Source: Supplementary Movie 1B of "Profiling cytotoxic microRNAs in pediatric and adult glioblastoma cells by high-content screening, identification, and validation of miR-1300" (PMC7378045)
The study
The authors transfect human adult and paediatric glioblastoma cells with a library of synthetic microRNA mimics, use nuclei counts to look for effects on cell number, and follow up one microRNA, miR-1300, in cell lines and patient-derived cultures.

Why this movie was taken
It is live imaging to follow individual cells over time, alongside fixed-cell and flow cytometry assays. The text says Movie 1B shows U251 cells (adult glioblastoma line) transfected with miR-1300; the label in the frames instead reads "gbm4", the name of a patient-derived glioma stem-like culture in the paper, so the cell type is unsure. No untreated control is shown alongside. Single panel, phase contrast, 20x objective, no fluorescent markers. Printed clock runs from 0 h 00 min 01 s to 29 h 40 min over 357 frames, about 5 min apart; the delay between transfection and the first frame is not stated. Scale bar 10 µm.

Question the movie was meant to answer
How do cells given miR-1300 behave over about 30 h, including whether and how they go through division?

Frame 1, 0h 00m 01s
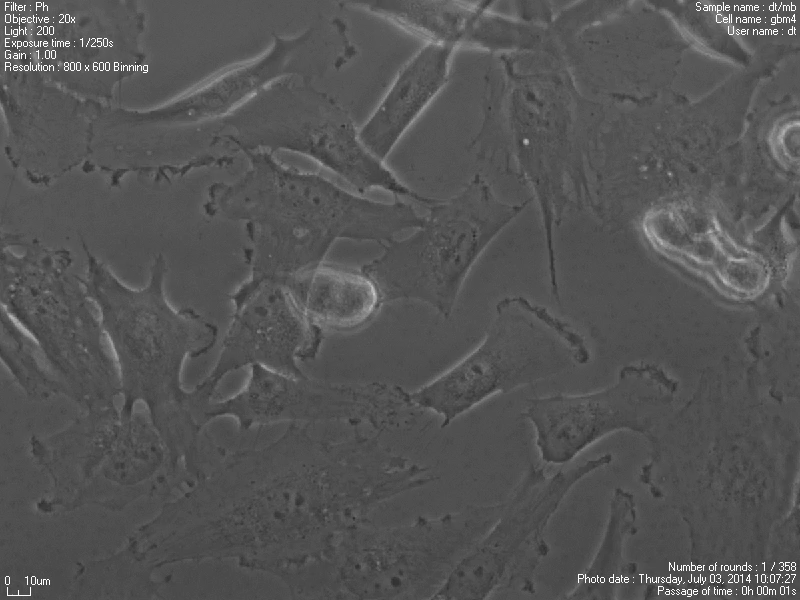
These are human glioblastoma cells on a flat substrate, either the U251 line or the patient-derived GBM4 culture, carrying a synthetic miR-1300 mimic. Mimics of this kind load into Argonaute and use a short seed sequence to repress many mRNAs at once, so protein levels fall over hours to days. An adherent glioma cell normally crawls by pushing out an actin-rich lamellipodium and retracting its rear. To divide, it loosens its adhesions, rounds up, separates its chromosomes, and pinches in two with an actomyosin ring before both daughters respread. The movie tests which of these steps still work.

At the start most cells are in interphase, well attached and apparently motile: they lie thin and broad, with dark, ruffled leading edges and, in some, a drawn-out trailing process. Several are very large and flat, which could reflect an early miR-1300 effect or simply this culture's variability; without a control I cannot say. A few cells are thick and phase-bright: an oval one among the spread cells, a round one at the edge of the field, and a two-lobed body. The lobed body may be a pair finishing cytokinesis, but a single frame cannot exclude failed division, two touching cells, or dying cells. What these do next should decide it.

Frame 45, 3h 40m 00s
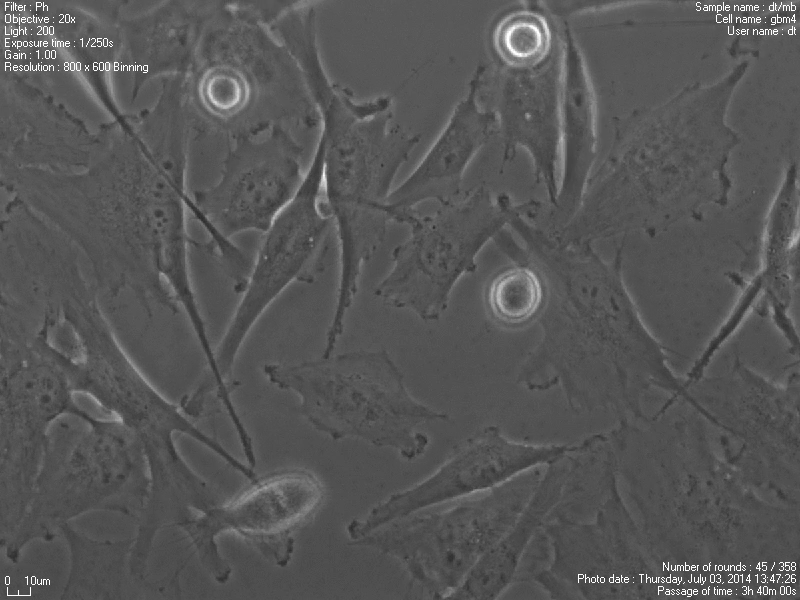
The cells still crawl and can divide, but at least one is staying round unusually long. The two-lobed body loosened and flattened within 35 min and was spread against its neighbours by about 1 h 15 min, so it was probably a post-mitotic pair rather than dying cells. Whether it separated cleanly is unclear. The oval cell also flattened. A third cell balled up by 30 min, cleaved into two clear lobes at 50 min, and by about 2 h lay spread as two bodies with a bright border between them. Its contractile ring therefore worked, although one daughter flattened some 50 min before the other.

Around 1 h 50 min a cell near the top became a smooth sphere and it is still round at 3 h 40 min. Two more spheres have since appeared, and a fourth cell is thickening, with fine fibres still tethering it. Spheres like these suggest mitotic rounding, by cortical actomyosin tension and osmotic swelling. If so, nearly two hours round without cleavage, against about half an hour in the cell that divided, could mean delayed chromosome alignment or checkpoint release. Simple detachment remains possible, and nothing yet ties it to miR-1300.

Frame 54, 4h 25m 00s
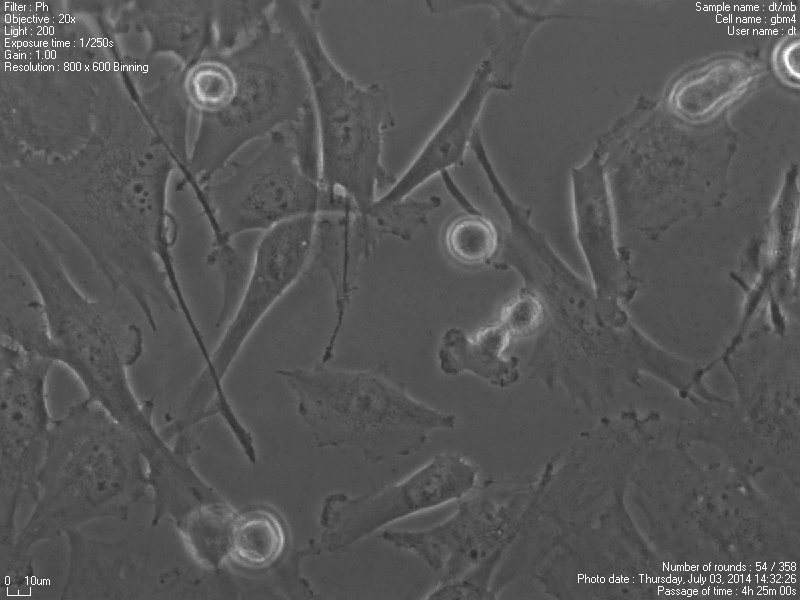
At least two of these cells complete furrowing. The central sphere elongates by 3 h 50 min and is two rounded lobes by 3 h 55 min. By 4 h 20 min the outer lobe is pushing out ruffled lamellipodia, so both the contractile ring and the Rac/Arp2/3-type actin programme of mitotic exit probably work. A bright bridge remains, so abscission is not proven. The lower oval cell rounds fully by about 4 h, with a faint internal band that may be its chromosome plate, elongates at 4 h 10 min, pinches at 4 h 15 min and is two bodies by 4 h 20 min, one already flattening while the other stays round.

The original sphere near the top shows no cleavage after about 2.5 h. It is displaced toward the field edge by a neighbour that balled up against it, so it is barely anchored, and that keeps detachment possible. Rounding continues: a flat cell beside the dividing one balls up between 3 h 55 min and 4 h 10 min.

Not all contraction is mitotic. Two upper neighbours retract abruptly by 3 h 50 min, probably as tension wins over failing adhesions. One respreads into a spindle within 20 min, while the other stays thick and is now elongated.

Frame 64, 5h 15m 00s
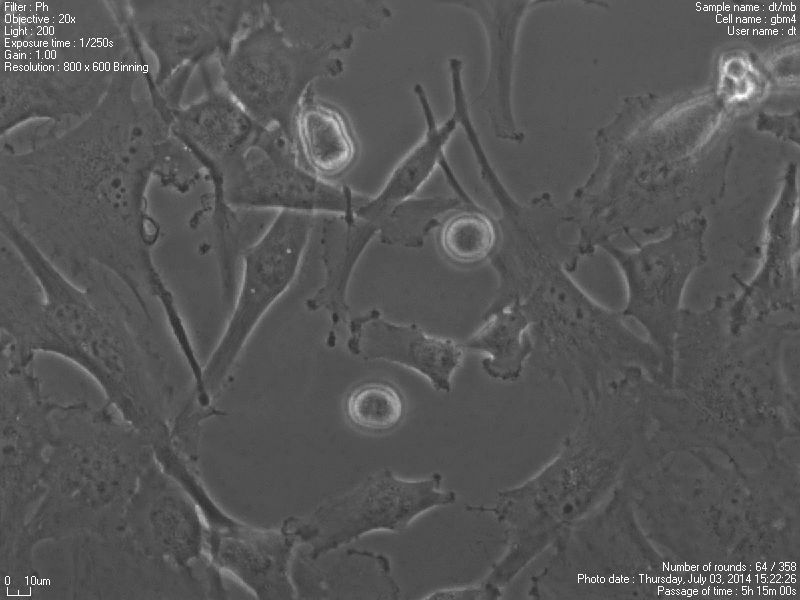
Cells are entering rounding and leaving it side by side, and two divisions now show a good exit. Both daughters of the central pair have flattened and ruffle by 5 h 15 min, about 80 min after furrowing, joined only by a narrow neck that could be a midbody bridge or simple contact. The lower pair is also spread by about 5 h as two bodies with a border between them, although its second daughter stayed round some 35 min longer than the first.

Two more spread cells have rounded quickly. The flat cell below the central pair shrinks by 4 h 50 min and is a sphere by 5 h 00 min; an upper neighbour narrows from 4 h 35 min, then balls up while still tethered by a process. The upper cell is now lopsidedly elongated without a furrow. The central sphere remains round after about an hour, still compatible with ordinary mitosis.

The upper-left sphere, the second to round, flattens by 5 h 00 min as one body after about 2 h, with no cleavage seen, so mitotic slippage is possible, though simple readhesion is too. The first sphere slips out of the field at about 4 h 30 min. A bright, lobed body enters at the same edge by 5 h 00 min and is probably that cell returning, now about 3 h after rounding; its lobes could be an irregular furrow, mitotic-exit blebbing or early death.

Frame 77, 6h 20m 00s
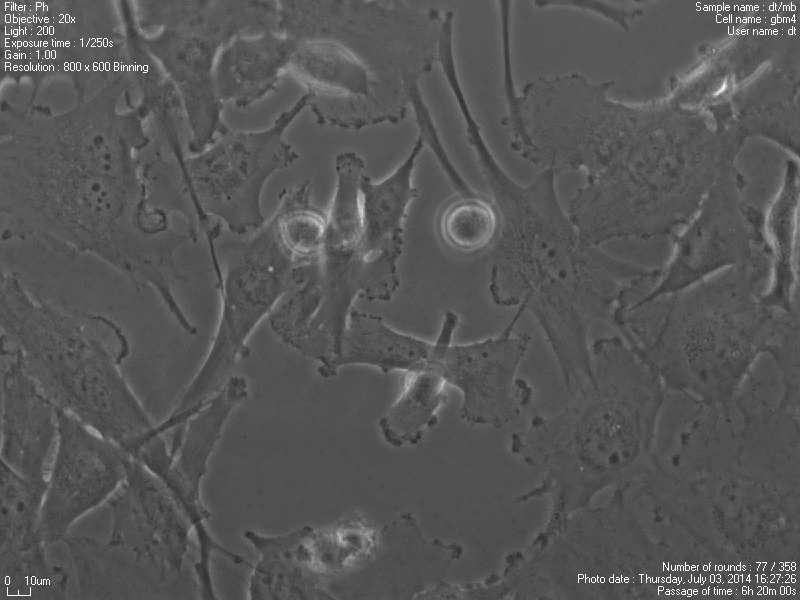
Several cells are now moving through mitosis quickly, so this culture has no uniform mitotic block. The sphere below the earlier daughter pair furrows at about 5 h 20 min, roughly half an hour after it began rounding, which argues for timely anaphase. Its lobes then move against the older pair and overlap, so I cannot confirm that they separated. A top cell does much the same: it is round by 5 h 30 min, passes through a blebbing, lobed stage at 5 h 55 min, and is two bodies that have begun to flatten by 6 h 10 min.

The central sphere is the exception, still uncleaved after about 2 h, which could be an unsatisfied spindle checkpoint or detachment. The tethered upper cell is two-lobed from 5 h 20 min to 5 h 30 min, yet a single rounded body occupies its place by 5 h 45 min. Either its furrow regressed or one daughter flattened under a neighbour. That body then spreads, and an elongated neighbour contracts into the round cell now beside it.

The lower spread cell rounds by 5 h 55 min, elongates with two dark masses inside at 6 h 15 min, then turns ragged and bright as two lobes emerge, most likely anaphase followed by cytokinetic blebbing. The lobed edge body resolves into two bright bodies by 5 h 30 min. One flattens by 5 h 50 min and the other by 6 h 20 min, so delayed division, if this is the first sphere, now looks likelier than death.

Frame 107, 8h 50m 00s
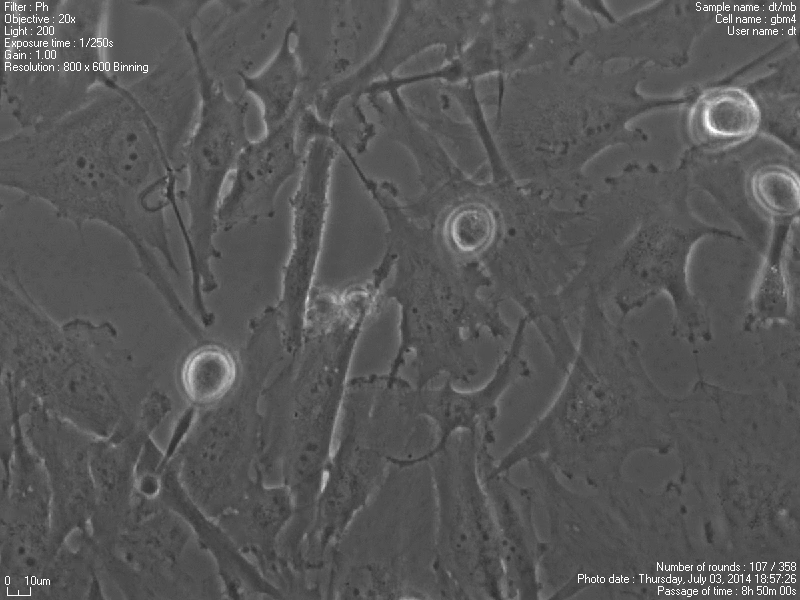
The cells keep entering and leaving mitosis, and furrowing is common, but separation looks less reliable than entry. The round upper cell is two clear lobes by 6 h 40 min and starts to flatten by 7 h 10 min. By 7 h 35 min a single thick body occupies that place, and it later stretches into a long spindle. This suggests the furrow regressed and left a binucleate cell, though one daughter slipping under its neighbour would look similar. A neighbour beside it rounds by 8 h 20 min and is already two blebbing lobes at 8 h 50 min, as expected when cortical tension redistributes at cytokinesis.

The ragged lower cell was dividing, not dying: its two lobes draw back into one oval outline between 6 h 45 min and 7 h 05 min, then flatten by 8 h as two dark-centred bodies with a border between them, probably daughters. A left-hand cell starts rounding at 6 h 25 min, cleaves at 7 h 10 min and is two spread bodies by 8 h. The lobes that overlapped the central pair have slid apart by about 7 h, so that division separated.

The central sphere, uncleaved after about 4.5 h, is now the strongest candidate for prolonged arrest; its unbroken outline argues against overt death. Three more cells have balled up, two still tethered by processes. Meanwhile ruffling interphase cells have filled most of the gap below centre, so lamellipodial migration remains active.

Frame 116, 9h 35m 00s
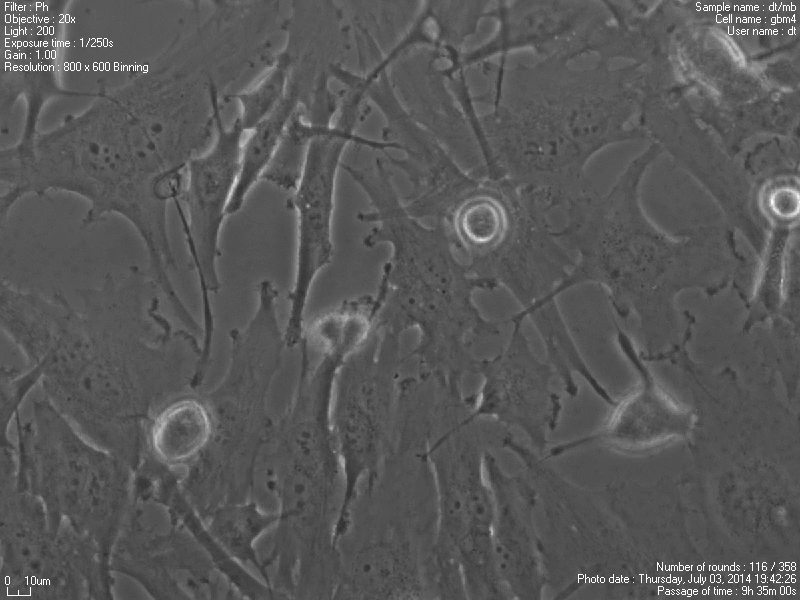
Mitotic entry and exit continue, while the central cell stays round. Its smooth sphere is now uncleaved after about 5 h 15 min, which fits prolonged checkpoint arrest better than ordinary mitosis, although chromosomes cannot be seen here. The blebbing cell calms into two compact lobes by 9 h 00 min, each with a dark centre that is probably a re-forming nucleus. The lobes remain pressed together at 9 h 35 min, so either abscission is pending or the furrow is incomplete.

The upper-right sphere turns ragged within 10 min and then flattens, suggesting mitotic exit, but overlap hides whether it divided. The left sphere becomes oval without a furrow.

Between 9 h 20 min and 9 h 30 min, a broad cell right of centre contracts into a thick triangle tethered by processes, either early rounding or abrupt retraction. Above it, a flat neighbour advances a ruffling lamellipodium into open substrate, so actin-driven protrusion persists.

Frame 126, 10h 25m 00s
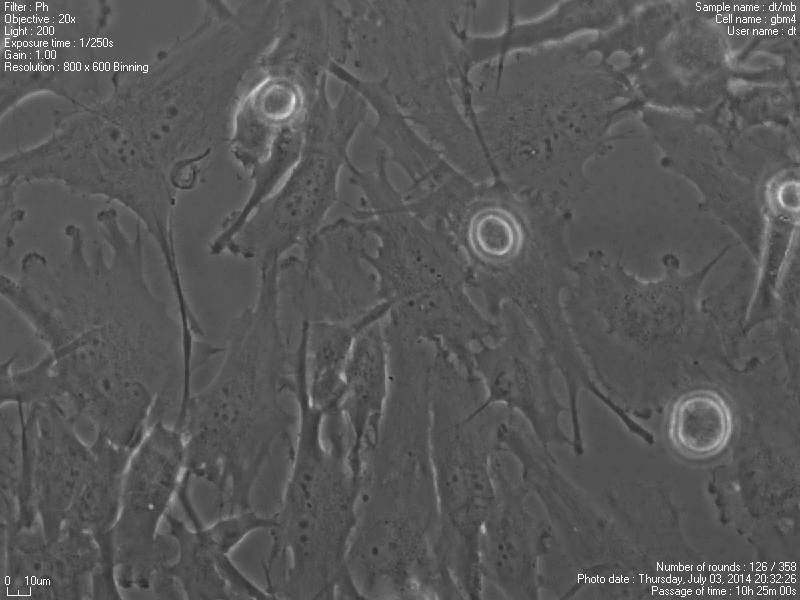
The cells keep dividing their time between mitotic rounding and crawling, and exit without a visible furrow recurs. The left sphere turns ragged by 9 h 50 min and is spread by 10 h 25 min with no cleavage seen, so mitotic slippage is a candidate, although simple readhesion or a furrow hidden by the neighbours would look similar. The two-lobed cell flattens by 10 h 00 min into what look like two adjoining bodies, probably daughters, though abscission is unproven.

The thick triangular cell is a sphere by 9 h 45 min and stays round, which favours mitotic entry over simple retraction. Upper-left, slender cells contract together within 10 min: one becomes a sphere while another respreads, so its retraction was reversible.

The central sphere has now gone about 6 h uncleaved, still smooth. Around it, interphase cells push ruffled lamellipodia into the central gap, and one withdraws its long tail, so front protrusion and rear retraction both still work.

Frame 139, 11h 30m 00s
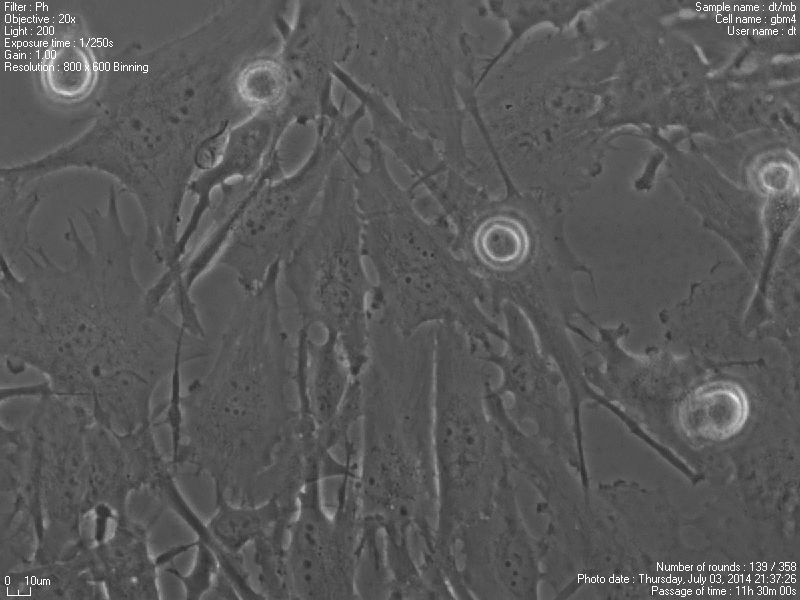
The cells leave rounding by more than one route, while the central cell stays as a smooth, uncleaved sphere after about 7 h. That persistence makes prolonged checkpoint arrest more likely, although phase contrast cannot show its chromosomes.

The upper-left sphere becomes two adjoining bright bodies by 10 h 35 min, only to look like one ragged, rounded body from 11 h 00 min onward. A furrow that regressed would explain this, as would one daughter lying over the other or over a neighbour. Its rough surface suggests blebbing from cortical contractility. The lower-right sphere turns oval by about 11 h, and from 11 h 10 min to 11 h 25 min two dark masses lie apart inside it, about 1 h 30 min after rounding. These are probably separating chromosomes, so it may be in anaphase, but its outline only becomes lopsided by 11 h 30 min and no clean furrow follows.

Another sphere appears at the upper left by 11 h 10 min, so rounding continues. Below the ragged body, two slender cells extend long processes across a neighbour's tail, showing that interphase polarity and protrusion persist.

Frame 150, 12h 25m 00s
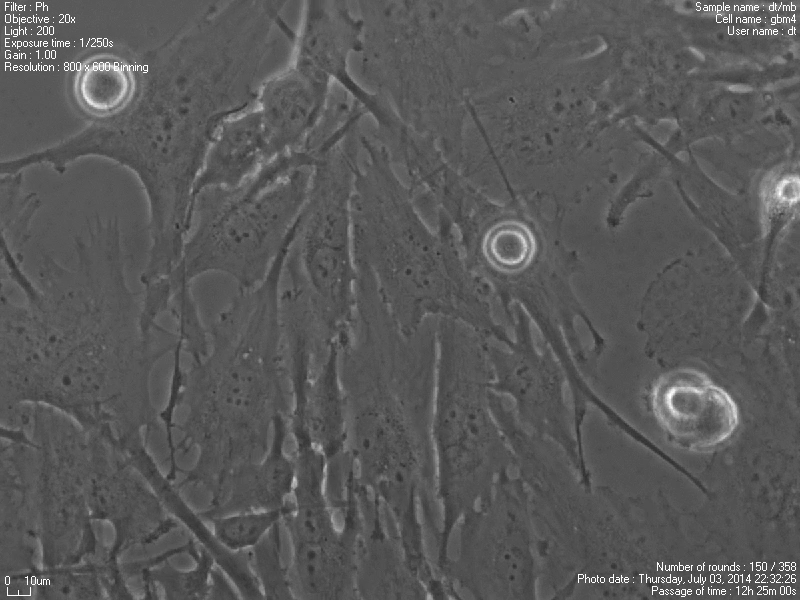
Two rounded cells now sit against each other near the lower right, but the sequence points to a second cell rounding rather than one cell dividing. The broad neighbour of the lower-right sphere is still spread at 11 h 50 min, thickens by 12 h 00 min and is round by 12 h 05 min, leaving a thin process behind, probably as adhesions loosen and cortical tension rises. By 12 h 25 min the two bodies overlap. The original sphere, which had shown two dark masses, rounds up again by 11 h 50 min with no furrow. If those masses were chromosomes, segregation was not followed by cleavage, which would leave a binucleate cell. It has been round for about 2 h 40 min.

The ragged upper-left cell settles after 12 h 00 min and is spread with ruffled edges by 12 h 25 min, without a new furrow. Slippage or furrow regression remains possible, but overlap could hide two daughters.

The central sphere remains smooth and uncleaved after about 8 h, consistent with prolonged arrest. Between these cells, a very thin lamella advances into the gap, then slows, so protrusion continues.

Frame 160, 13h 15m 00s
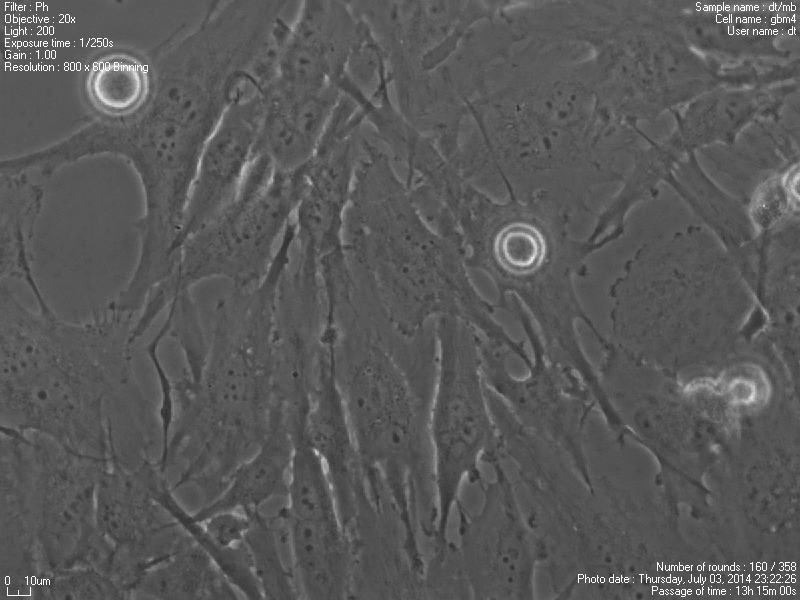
The two touching rounded cells at the lower right now part ways, one respreading while the other stays round. The lower body loses its bright rim from 12 h 35 min and spreads as a thin, ragged sheet by 13 h 15 min, presumably as cortical tension falls and adhesions re-form. Followed through the overlap, the body that flattens is probably the original sphere, swinging below the newcomer. It would then leave mitosis after about 3 h as one cell, without a furrow, making failed cytokinesis or slippage a strong candidate. The newcomer remains round after about an hour.

The central sphere remains smooth and uncleaved after about 9 h, and the upper-left sphere after about 2 h. A granular body now swells beside the sphere at the right-hand edge, too cropped to separate division from blebbing or early death.

Between them, the thin lamella creeps forward with a more strongly ruffled rim, whereas a spiky lamella on the left withdraws after 12 h 50 min, enlarging the gap.

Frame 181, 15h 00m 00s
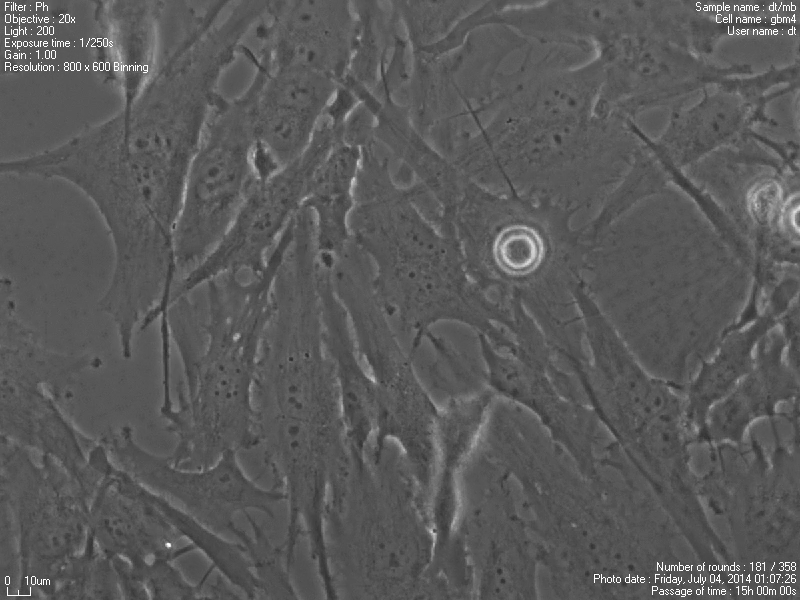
The cells keep furrowing, while the central cell stays uncleaved. A spindle-shaped cell below centre thickens by 13 h 30 min, is oval by 13 h 50 min with a faint internal band that may be a metaphase plate, and is two lobes by 14 h 20 min, so about 50 min takes it from rounding to cleavage. By 15 h 00 min, however, its waist has widened and the lobes read as one drawn-out body, so either the daughters are sliding past each other or the furrow is giving way. The upper-left sphere becomes two bodies by 13 h 30 min, after about 2 h 20 min round; these move apart and flatten, so furrowing worked there too, though abscission is unproven.

The remaining lower-right sphere turns granular, loses its bright rim and is flat by 14 h 10 min without visible cleavage, so slippage or reversible rounding remains possible. The central sphere is still smooth after nearly 11 h, strengthening the case for arrest. At the right edge, the granular body stays round and undivided, leaving early death open.

The thin lamella crosses its gap and stops ruffling by about 14 h 10 min, probably because contact with its neighbours damps protrusion.

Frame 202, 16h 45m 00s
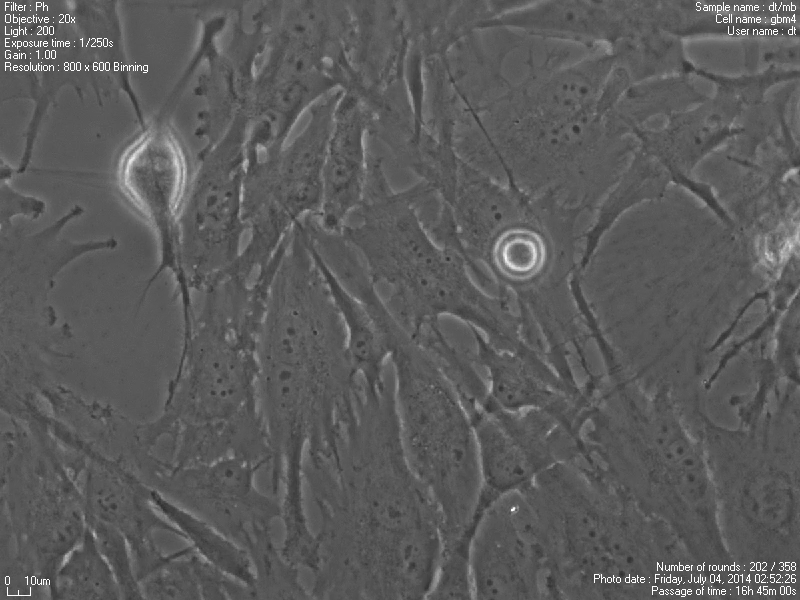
The broad cell at the left edge of the cluster is very probably entering mitosis. It is still flat with distinct nucleoli at 16h 10m. The nucleoli lose about half their contrast between 16h 10m and 16h 25m, before the cell has thickened and while a neighbour's stay dark. By 16h 30m it has narrowed, and by 16h 45m it is a thick, bright body held by processes at both ends. Nucleoli disassemble at mitotic onset in other human cells [PMC11101645], and their loss ahead of the contraction is hard to explain by abrupt retraction alone.

The central sphere is still smooth and uncleaved after about 12.5 h. Arrest remains the best reading, with no overt sign of death such as blebbing.

At the right edge, the sphere leaves view while the granular body turns ragged and irregular, either respreading or dying. The cells below it withdraw from a scalloped sheet into thin branches, so adhesions there are failing or retracting. Elsewhere protrusion persists: a far-left cell extends dark-tipped fingers into open substrate, and a forked cell below centre broadens into the gap.

